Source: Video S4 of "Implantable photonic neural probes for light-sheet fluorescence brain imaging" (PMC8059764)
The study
The authors build thin silicon probes that are inserted into brain tissue and emit sheets of 488 nm light, and compare imaging with these sheets against ordinary epi-illumination through the microscope.

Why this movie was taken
It is the epi-illumination counterpart to Video 3. The sample is a 450 µm thick living sagittal cerebellum slice from a wild-type C57BL/6 mouse, bath-loaded with the green calcium dye Cal-520 AM (brighter when calcium rises). Labelled cells are likely a mix of neurons and glia. The slice is perfused with aCSF containing 4-aminopyridine, used to make neurons hyperexcitable. Single grayscale panel, cropped, viewed from above with a 10x objective; the probe is in the slice. Illumination was alternated between the two modes during the recording. Exposure 100 ms; played in real time. No clock or scale bar.

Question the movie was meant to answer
What cells and what fluorescence changes over time can be seen in this slice under epi-illumination?

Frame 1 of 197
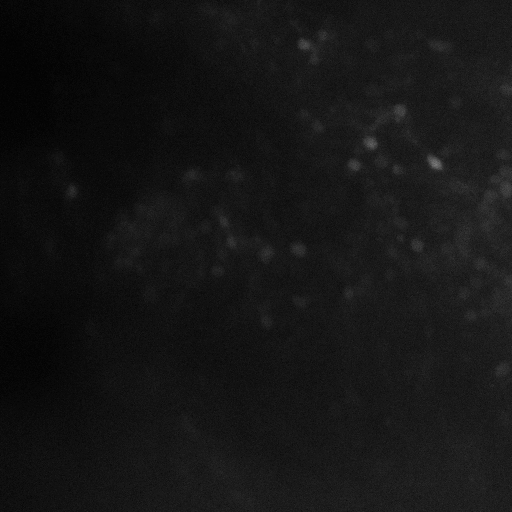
This living cerebellar slice holds neurons and glia that have taken up Cal-520 AM; intracellular esterases cleave the dye and trap it in the cytoplasm, where it brightens as calcium binds. At rest, pumps and exchangers keep cytosolic calcium near 100 nM. Spikes open voltage-gated calcium channels and raise it within milliseconds, while glia typically produce slower rises by release from internal stores. The 4-aminopyridine in the bath blocks several voltage-gated potassium channels, including Kv1 and Kv3 types, so neurons repolarise slowly, fire more readily and release more transmitter. The recording asks which cells then show calcium changes.

At this moment a scattered minority of cell bodies stands out from weakly fluorescent tissue. Most are compact and rounded; the brightest is spindle-shaped, and faint strands near it and near a neighbouring rounded cell may be processes. Their identity is open: interneurons, granule cells and glia are all possible, and no row of large Purkinje somata is evident to fix the layer. Brightness in one frame mixes calcium with dye loading and depth, so the spindle-shaped cell may be active or simply well loaded. The hazy patches probably combine neuropil with out-of-focus cells; only changes over time can reveal activity.

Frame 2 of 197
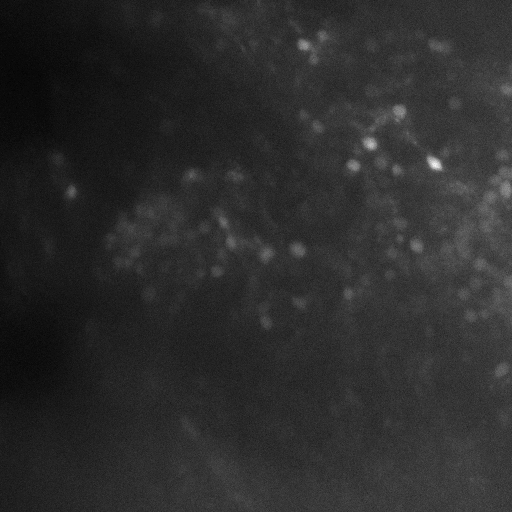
The cells probably did not change their calcium together here. Every soma, the neuropil and even the cell-poor tissue brighten roughly in proportion within one frame, which points to the excitation light coming up as illumination modes alternate. A 4-aminopyridine-driven burst can recruit many neurons at once, but it should favour responsive cells and would not be expected to lift dim background equally. The spindle-shaped cell keeps its lead over its neighbours, so it still cannot be called active.

The stronger excitation does reveal more anatomy. The hazy patch I described as neuropil and blur now resolves partly into a cluster of small, closely packed round somata; this packing suggests granule cells, though without a scale or marker that remains a guess. The spindle-shaped cell extends a thin, slightly beaded process from one pole toward the rounded cell nearby, consistent with a neuronal interneuron, although contact between the two is not established.

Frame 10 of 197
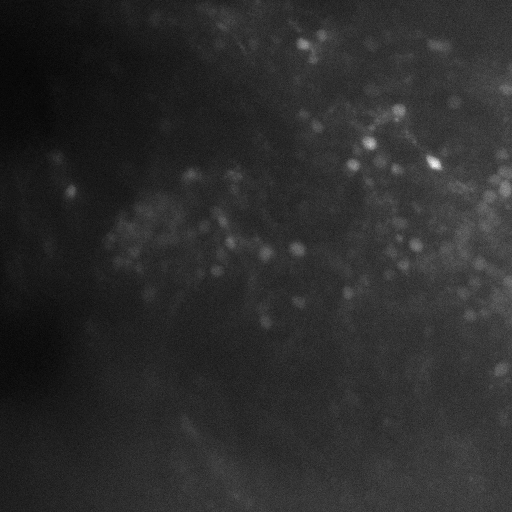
Some cells load calcium while others are already clearing it, a pattern that excitation light alone would not give. At frame 4 the tissue just under a hazy cell above the granule-like cluster brightens in the same frame as a patch at the far edge of the labelled tissue, more than ten soma diameters away. A small soma below the group of bright rounded cells follows at about frame 7, and another just below a well-loaded rounded cell, in the field beneath the spindle-shaped cell, by frame 10. Meanwhile an elongated structure beside the cluster, bright when the light came up, loses about a quarter of its signal above baseline, so it was probably active before the recording.

Staggered somatic onsets fit calcium entry during spiking in 4-aminopyridine. The joint rise of two distant sites could reflect shared input, but one coincidence cannot show that, and glial store release remains possible.

The spindle-shaped cell stays bright without a transient, so heavy dye loading or sustained high calcium explains it better than a burst. The packed cluster shows no collective response.

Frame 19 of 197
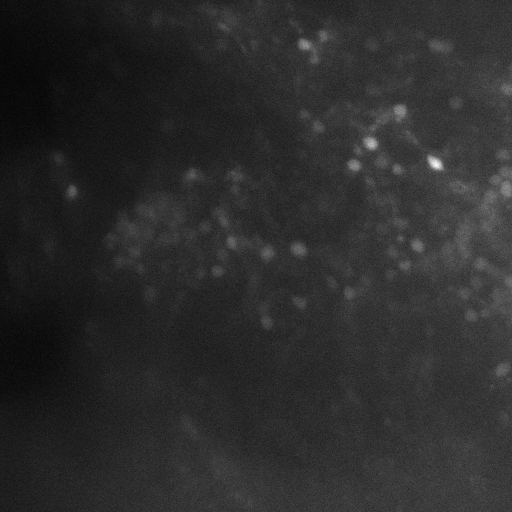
The two distant sites that brightened together at frame 4 raise their calcium together again at frame 18, once more within a single frame. A repeat of the same pairing points to shared drive, perhaps one mossy fibre reaching both places or parts of one cell lying in both, though two events are few.

At about the same time a soma beside a brighter rounded cell, at the lower edge of the loaded cells, emerges from almost blank tissue over frames 17 to 18 and stays bright. That fits the onset of calcium entry during firing under 4-aminopyridine; its persistence could mean continued firing or slow clearance.

The small somata that rose by frame 10 peak near frames 12 to 13 and have only begun to dim by frame 19, so their calcium leaves much more slowly than it entered. The elongated structure beside the granule-like cluster keeps clearing and is down to about half its starting signal. Most well-loaded cells, including the spindle-shaped cell, hold steady, so the drive reaches a few cells and does not recruit the whole tissue.

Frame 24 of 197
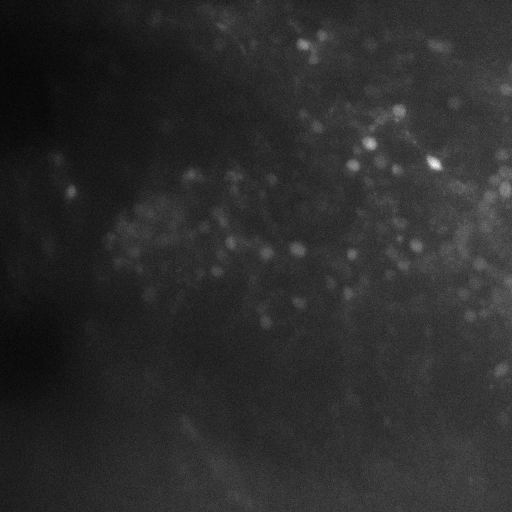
Three separate somata take up calcium almost in the same frame. The strongest lies midway between two well-loaded cells, in the field beneath the spindle-shaped cell: barely visible before, it jumps at frame 23 by about 60% of its local brightness. A second, between the granule-like cluster and the spindle-shaped cell's group, rises at frame 23 too, and a third, closer to the first, at frames 23 to 24. Neighbours barely change, which excludes a shift in focus or excitation.

A rise this fast, roughly 100 ms if each frame is one exposure, fits spike-driven entry through voltage-gated channels better than the slower store release typical of glia. The cells are therefore probably neurons, perhaps granule cells, bursting because 4-aminopyridine slows repolarisation. Shared timing across several soma diameters suggests common input: a single mossy fibre forms 3 to 20 rosettes, each contacting the claws of about 15 dendrites (PMC5390267). It remains a single coincidence, though.

Near-invisibility beforehand shows that dark tissue can hold loaded, quiet cells. The spindle-shaped cell and the cluster as a whole show no clear transient.

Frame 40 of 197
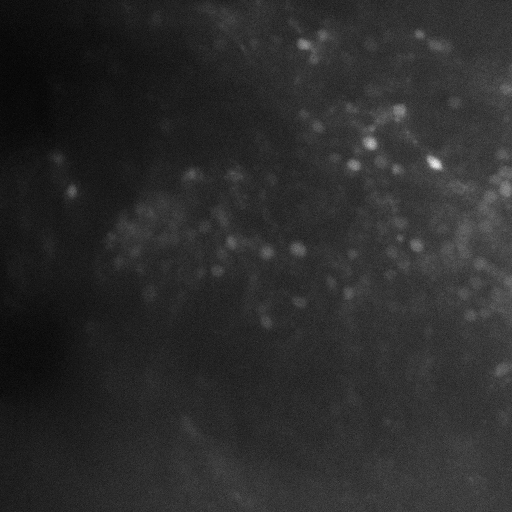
The soma that rose abruptly between two well-loaded cells now clears its calcium, the first somatic transient followed here from its abrupt onset well into its decay. It keeps about 70% of its rise at frame 33, half near frame 38 and 40% at frame 40, so its half-fall is about 1.4 seconds at 100 ms per frame. Its two partners from frame 23 decay alongside it, while the well-loaded cells hold steady, so bleaching or dimmer excitation is unlikely. A one-frame rise followed by a fall over seconds fits a brief spike burst, then removal by pumps, exchangers and store uptake, with dye buffering prolonging the fall. Bulk-loaded granule cells in other slices show half-decays near 2.7 seconds with a different dye (PMC3995049), so a neuronal reading fits, without identifying the cell type.

Other cells start. A soma on the far side of the rounded cells from the spindle-shaped cell jumps at frame 25, and a compact soma next to an elongated hazy cell, beyond the spindle-shaped cell, rises over frames 33 to 36 and stays bright. Firing therefore passes between cells, in small groups or singly.

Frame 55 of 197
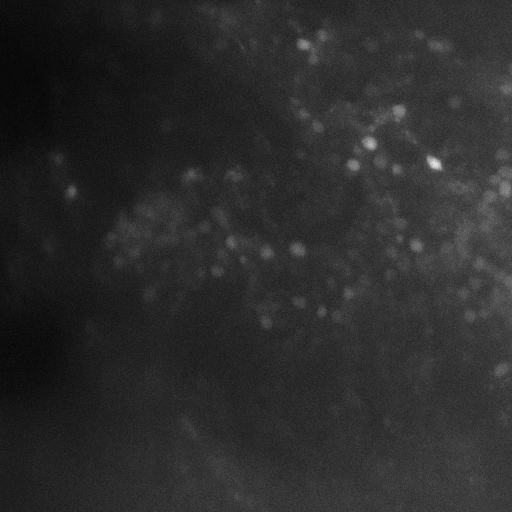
Several cells begin to take up calcium, two pairs of them as near-neighbours acting together. At frame 50 two adjoining small somata on the far side of the rounded cells from the spindle-shaped cell rise in the same frame. At frame 54 two neighbouring somata along the lower edge of the loaded cells do the same, one strongly and one more weakly. Adjacent cells that start together may share synaptic input, be electrically coupled or, in this blurred image, partly overlap; one event per pair cannot decide. A very small soma at the edge of the granule-like cluster brightens earlier, at about frame 42, and is still visible at the end.

The compact soma beside the elongated hazy cell holds its peak to about frame 42, then falls to roughly 40% by frame 55, while the hazy cell stays steady. The soma midway between two well-loaded cells has nearly returned to baseline. Fast onset and slower clearance still favour spiking neurons under 4-aminopyridine. The spindle-shaped cell and the packed cluster as a whole remain steady, so this is local grouping and not a network burst.

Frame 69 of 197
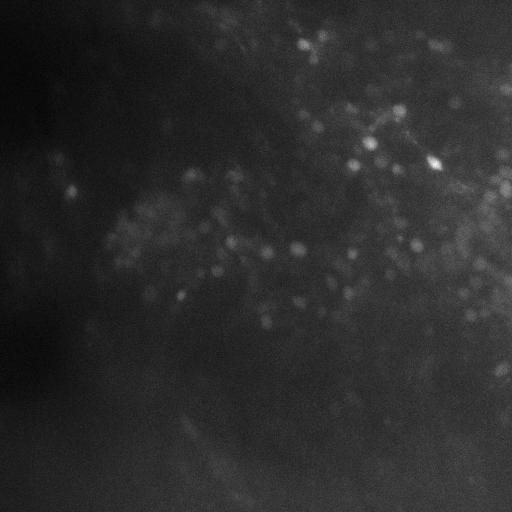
Cells that fired before now fire again. At frame 59 the patch at the far edge of the labelled tissue and the sites under the hazy cell above the granule-like cluster brighten within one frame of each other, as they did at frames 4 and 18. Three matching events make chance unlikely and point to shared input or parts of one cell. A soma in the spindle-shaped cell's group, first active at frame 25, rises again at frame 62. The soma midway between two well-loaded cells jumps at frame 69, 4.6 seconds after its first burst at 100 ms per frame, but its two earlier partners stay quiet, so it can also fire without them. Recovery followed by another fast rise favours repeated 4-aminopyridine-driven spiking over damage or passive overload.

A small soma just outside the cluster rises over frames 66 to 67 and stays bright, and a soma at the cluster's lower edge loads more gradually from about frame 57. The adjacent pair at the lower edge of the loaded cells falls to about half. Bright neighbours hold steady, and no network-wide burst appears.

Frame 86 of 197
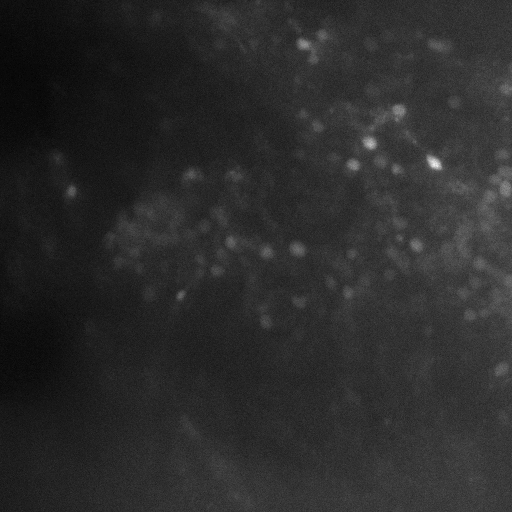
The soma midway between two well-loaded cells clears its second calcium load, falling to half near frame 84 and about 40% by frame 86, while the rounded cells on either side hold steady. Its half-fall again takes a little over a second at 100 ms per frame, so clearance shows no obvious sign of failing under 4-aminopyridine. The soma in the spindle-shaped cell's group drops to about a fifth.

The small soma just outside the granule-like cluster behaves differently: nearly two seconds after its rise it is still at about 95% of its peak. Continued firing could hold calcium up, but so could prolonged store release, so this cell may not be a brief burster or even a neuron.

New activity appears in and around the cluster. At about frame 79 a small soma beside it and one within it rise together, the former by about a third of its local brightness, and a soma at its lower edge loads gradually from about frame 74. Individual members of the packed cluster do therefore respond, although the cluster as a whole stays nearly flat, as does the spindle-shaped cell.

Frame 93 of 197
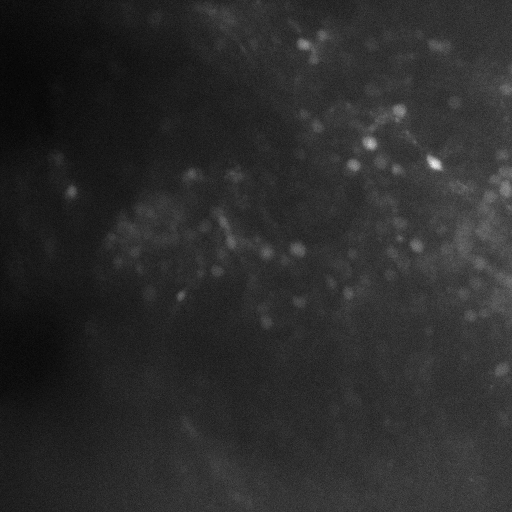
Calcium rises in several places within about four frames. The elongated structure at the side of the granule-like cluster facing the well-loaded cells, which was bright as the recording began and then cleared, loads again: it starts near frame 90 and reaches most of its height by frame 93. If each frame is 100 ms, that takes a few hundred milliseconds, slower than the one-frame jump at frame 23. A dendrite or narrow soma filling during repeated spikes would fit, but so would a glial process releasing stored calcium. Overlap in depth could make it only seem to join the steady rounded soma, so contact or a spreading wave cannot be inferred.

A small soma between two closely spaced well-loaded cells rises at about frame 91. At frames 92 to 93 several patches among the packed cells beyond the spindle-shaped cell brighten together, as shared input or overlapping cells and neuropil could produce.

The soma midway between two well-loaded cells retains only the tail of its second load. The spindle-shaped cell and its rounded neighbours hold steady, so brighter excitation does not explain these rises.

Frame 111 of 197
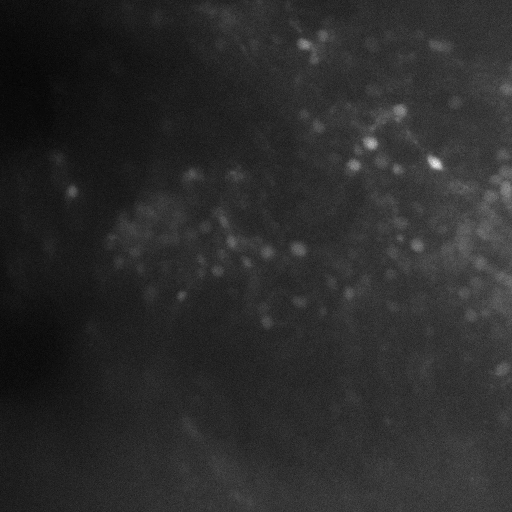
The elongated structure beside the granule-like cluster starts to clear its calcium. It peaks near frame 98 and is at about half by frame 111, while the rounded soma at its end remains bright. This unequal fall suggests two overlapping cells, or a process clearing calcium separately from its soma. A half-fall over about 1.3 seconds at 100 ms per frame resembles the somatic transients and modestly favours spike-driven entry over slower glial store release. The packed cells beyond the spindle-shaped cell, by contrast, keep almost all of the calcium signal they gained at frames 92 to 93, so clearance or firing differs between cells.

The stronger of the lower-edge pair that rose at frame 54 fires again at frames 97 to 98, this time without its neighbour, and falls to about 30%. The small soma beside the cluster fires again at frame 107, and the very small soma just below the elongated structure jumps at frame 109. The plateau in the soma outside the cluster finally begins to fall. The spindle-shaped cell and most rounded cells hold steady, so each cell keeps its own rhythm apart from the occasional shared onset.

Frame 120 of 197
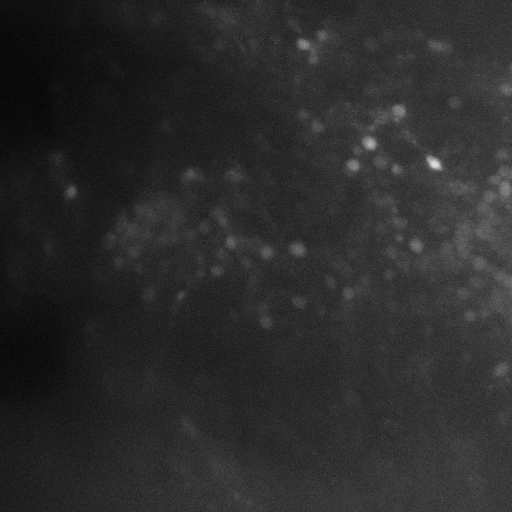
Recovery dominates this interval: cells that had recently taken up calcium clear it, and no new onset is strong. The compact soma that stood out just below the elongated structure falls to just under half of its peak by frame 120, about 0.9 seconds at 100 ms per frame. That begins the decay missing from the last note and supports a brief, probably spike-driven load removed by pumps, exchangers and store uptake. The small soma beside the granule-like cluster drops to half at a similar pace, and the elongated structure to about 30%.

The small bright soma just outside the lower edge of the cluster also reaches half only now, some five seconds after it rose at frame 67. Its long plateau sets it apart from the brief responders and implies sustained entry or release.

The rounded somata nearby lose much less, so reduced excitation cannot explain these falls, and the spindle-shaped cell remains steady. The quiet stretch suggests that 4-aminopyridine is producing intermittent bursts, with no continuous network discharge.

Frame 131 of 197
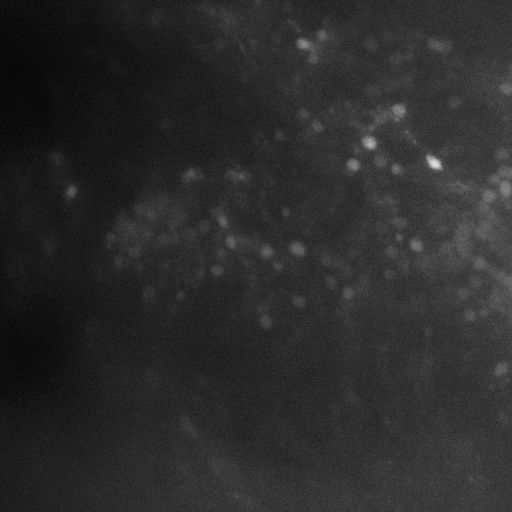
Firing resumes after the quiet stretch, and at least seven cells join within about three frames. A soma just below and between two closely spaced well-loaded cells, silent until now, rises at about frame 126, as the part of the elongated structure nearest the granule-like cluster loads again. Between frames 129 and 131 two small somata in the dim tissue between the cluster and the spindle-shaped cell's group, the tissue beside a hazy cell above the cluster, a soma among the well-loaded cells and two sites near the elongated hazy cell all brighten.

Such clustered onsets could reflect input shared by part of the slice under 4-aminopyridine, although with so many active cells some overlap is expected by chance. A focus shift is unlikely, because the spindle-shaped cell and its bright neighbours neither sharpen nor change.

Meanwhile the soma outside the cluster's lower edge keeps clearing. Activity therefore mixes solitary bursts with brief recruitment of small groups, and still stops well short of a network-wide burst.

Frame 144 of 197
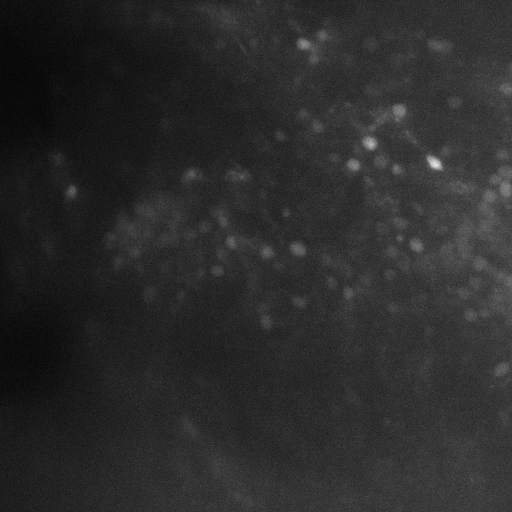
Most of the cells recruited near frame 130 hold their calcium through this interval. By frame 144 the brighter soma in the dim tissue keeps over 80% of its rise, another, nearer the spindle-shaped cell's group, has not begun to fall, and the site beside the hazy cell above the granule-like cluster keeps over 75%. These plateaus, lasting more than a second at 100 ms per frame, suggest continued spiking or slow clearance. The soma below and between two closely spaced well-loaded cells falls to about half, and the elongated structure to about a quarter, while rounded neighbours hold steady; calcium is therefore removed at different rates in different cells.

New activity appears near the spindle-shaped cell. A soma right beside it rises within a frame at about frame 134 and is back to half by frame 144. A soma below the rounded cells, active at frame 7, rises again at frames 133 to 134, and a weaker one nearby follows. The spindle-shaped cell itself does not change, so nothing shows that it drives them.

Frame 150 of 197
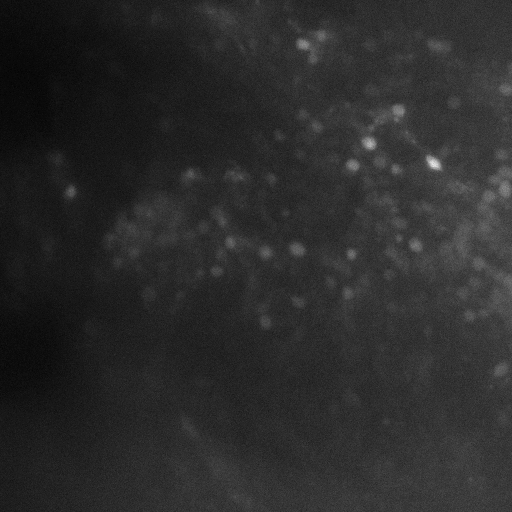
The same three somata that took up calcium together at frame 23 do so again at frame 146. The soma midway between two well-loaded cells, beneath the spindle-shaped cell's group, jumps from background to bright in one frame for its third burst; its near neighbour and the soma beside a hazy cell above the granule-like cluster rise in the same frame or the next. Their neighbours hold steady. A precise repeat 12 seconds later, at 100 ms per frame, makes coincidence unlikely and points to shared excitatory input. Because the first soma fired alone at frame 69, the three are separate cells that the input recruits together only on some occasions.

A one-frame rise again favours spike-driven entry through voltage-gated channels, and the calcium has hardly begun to fall four frames later. Another soma, beyond the spindle-shaped cell's lower side, rises at about frame 148.

In the dim tissue the somata loaded near frame 130 still hold half to nine tenths of their rise. The spindle-shaped cell and the cluster stay steady.

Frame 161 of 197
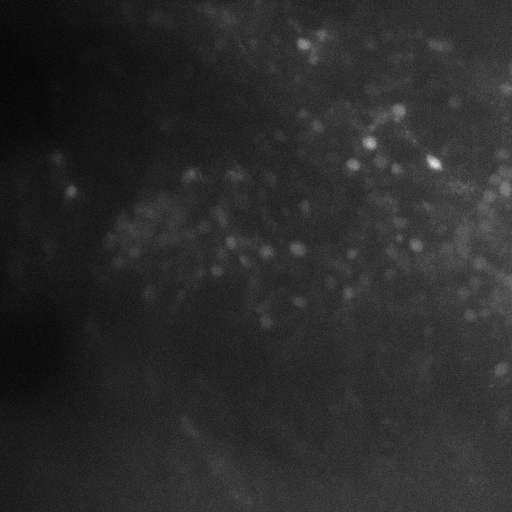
The cells that took up calcium together at frame 146 now clear it side by side. By frame 161 the soma in the wide gap between two well-loaded cells and its partner beside the hazy cell above the granule-like cluster are each at a little over half of their peaks, 1.5 seconds after onset at 100 ms per frame. Their well-loaded neighbours hold steady, so both decays fit extrusion and store uptake after spike-driven entry.

Other cells take over. At frames 153 to 154 three small sites beyond the rounded cells, two of them near one another and one close to the elongated hazy cell, rise together. A small soma in the dim tissue between the cluster and the spindle-shaped cell's group rises over frames 155 to 157 and stays at its peak. By frame 161 the compact soma just below the elongated structure, active at frame 109, fires again. The spindle-shaped cell stays steady. Firing under 4-aminopyridine thus continues as single bursts interspersed with small joint events.

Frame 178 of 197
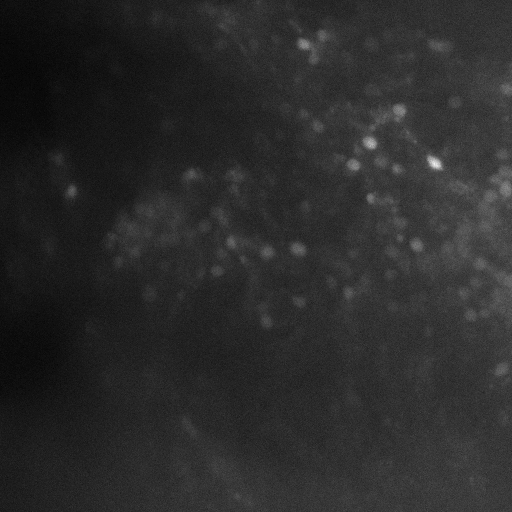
At frame 166 the distant sites that acted together at frames 4, 18 and 59 do so a fourth time: the patch at the far edge of the labelled tissue and the sites under the hazy cell above the granule-like cluster brighten in the same frame. Such fidelity across more than ten soma diameters implies shared drive, for example one mossy fibre with several rosettes, or parts of a single cell. The far patch peaks at once, while the tissue under the hazy cell climbs for several more frames, so entry or dye filling differs between the sites.

A small soma below the rounded cells of the spindle-shaped cell's group then takes up calcium strongly, by about two thirds of its local brightness: absent at frame 172, it is near its peak by frame 174. Unchanged neighbours argue against brighter excitation, and a faint hazy strip beside it was already present.

Earlier responders clear: the soma in the dim tissue keeps about 60%, the soma just below the elongated structure about 40%, and the frame 146 cell less than a fifth. The spindle-shaped cell stays steady.

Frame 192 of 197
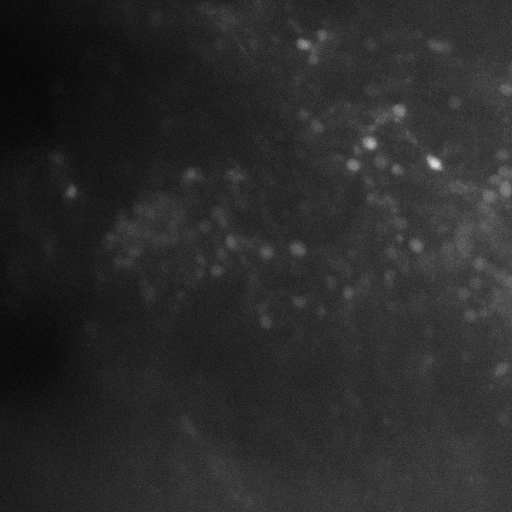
A group of somata in and beside the granule-like cluster takes up calcium together. At frames 183 to 184 the small soma beside the cluster fires for the third time, one within it rises, a soma near its lower edge jumps, and another at that edge starts a slower climb that continues to the end of the interval. The soma beside the cluster and the one within it also rose together at frame 79, which favours shared input under 4-aminopyridine over chance, although two joint events are few.

The small soma below the rounded cells of the spindle-shaped cell's group clears the calcium it gained near frame 174, reaching half near frame 187 and about a third by frame 192, while its rounded neighbours hold steady. The strip beside it outlasts the transient, which supports its being separate tissue.

The stronger soma at the lower edge of the loaded cells, active at frames 54 and 97, fires again at frames 179 to 181 and falls to just under half by frame 192. Brief burst and slower extrusion again explain the shape. The spindle-shaped cell is unchanged.

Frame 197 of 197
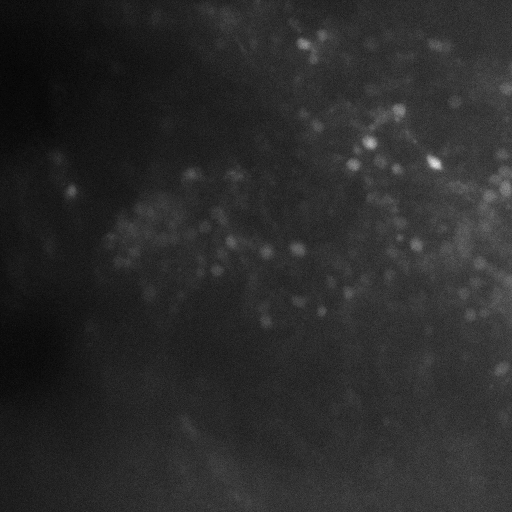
The compact soma at the lower edge of the loaded cells takes up calcium again as the recording ends. It still holds nearly half of the load it gained at frame 180 when it jumps at frames 194 to 195, and it stays bright to frame 197 while its rounded neighbours hold steady. The second load thus arrives about 1.5 seconds after the first, at 100 ms per frame, before clearance is complete, as closely spaced bursts would produce. Its decay falls outside the movie.

A soma at the lower edge of the granule-like cluster stays near its peak, while one just outside it fades. The spindle-shaped cell remains steady.

Overall, dim small somata show fast onsets and mostly second-scale decays, probably 4-aminopyridine-driven neuronal firing, with a few plateaus lasting several seconds. Activity is sparse but not wholly asynchronous: small sets of cells, some far apart, start in the same frame more than once, as shared input would produce. Many loaded cells never visibly change; those could be quiet neurons or glia, and dye brightness alone cannot tell them apart.

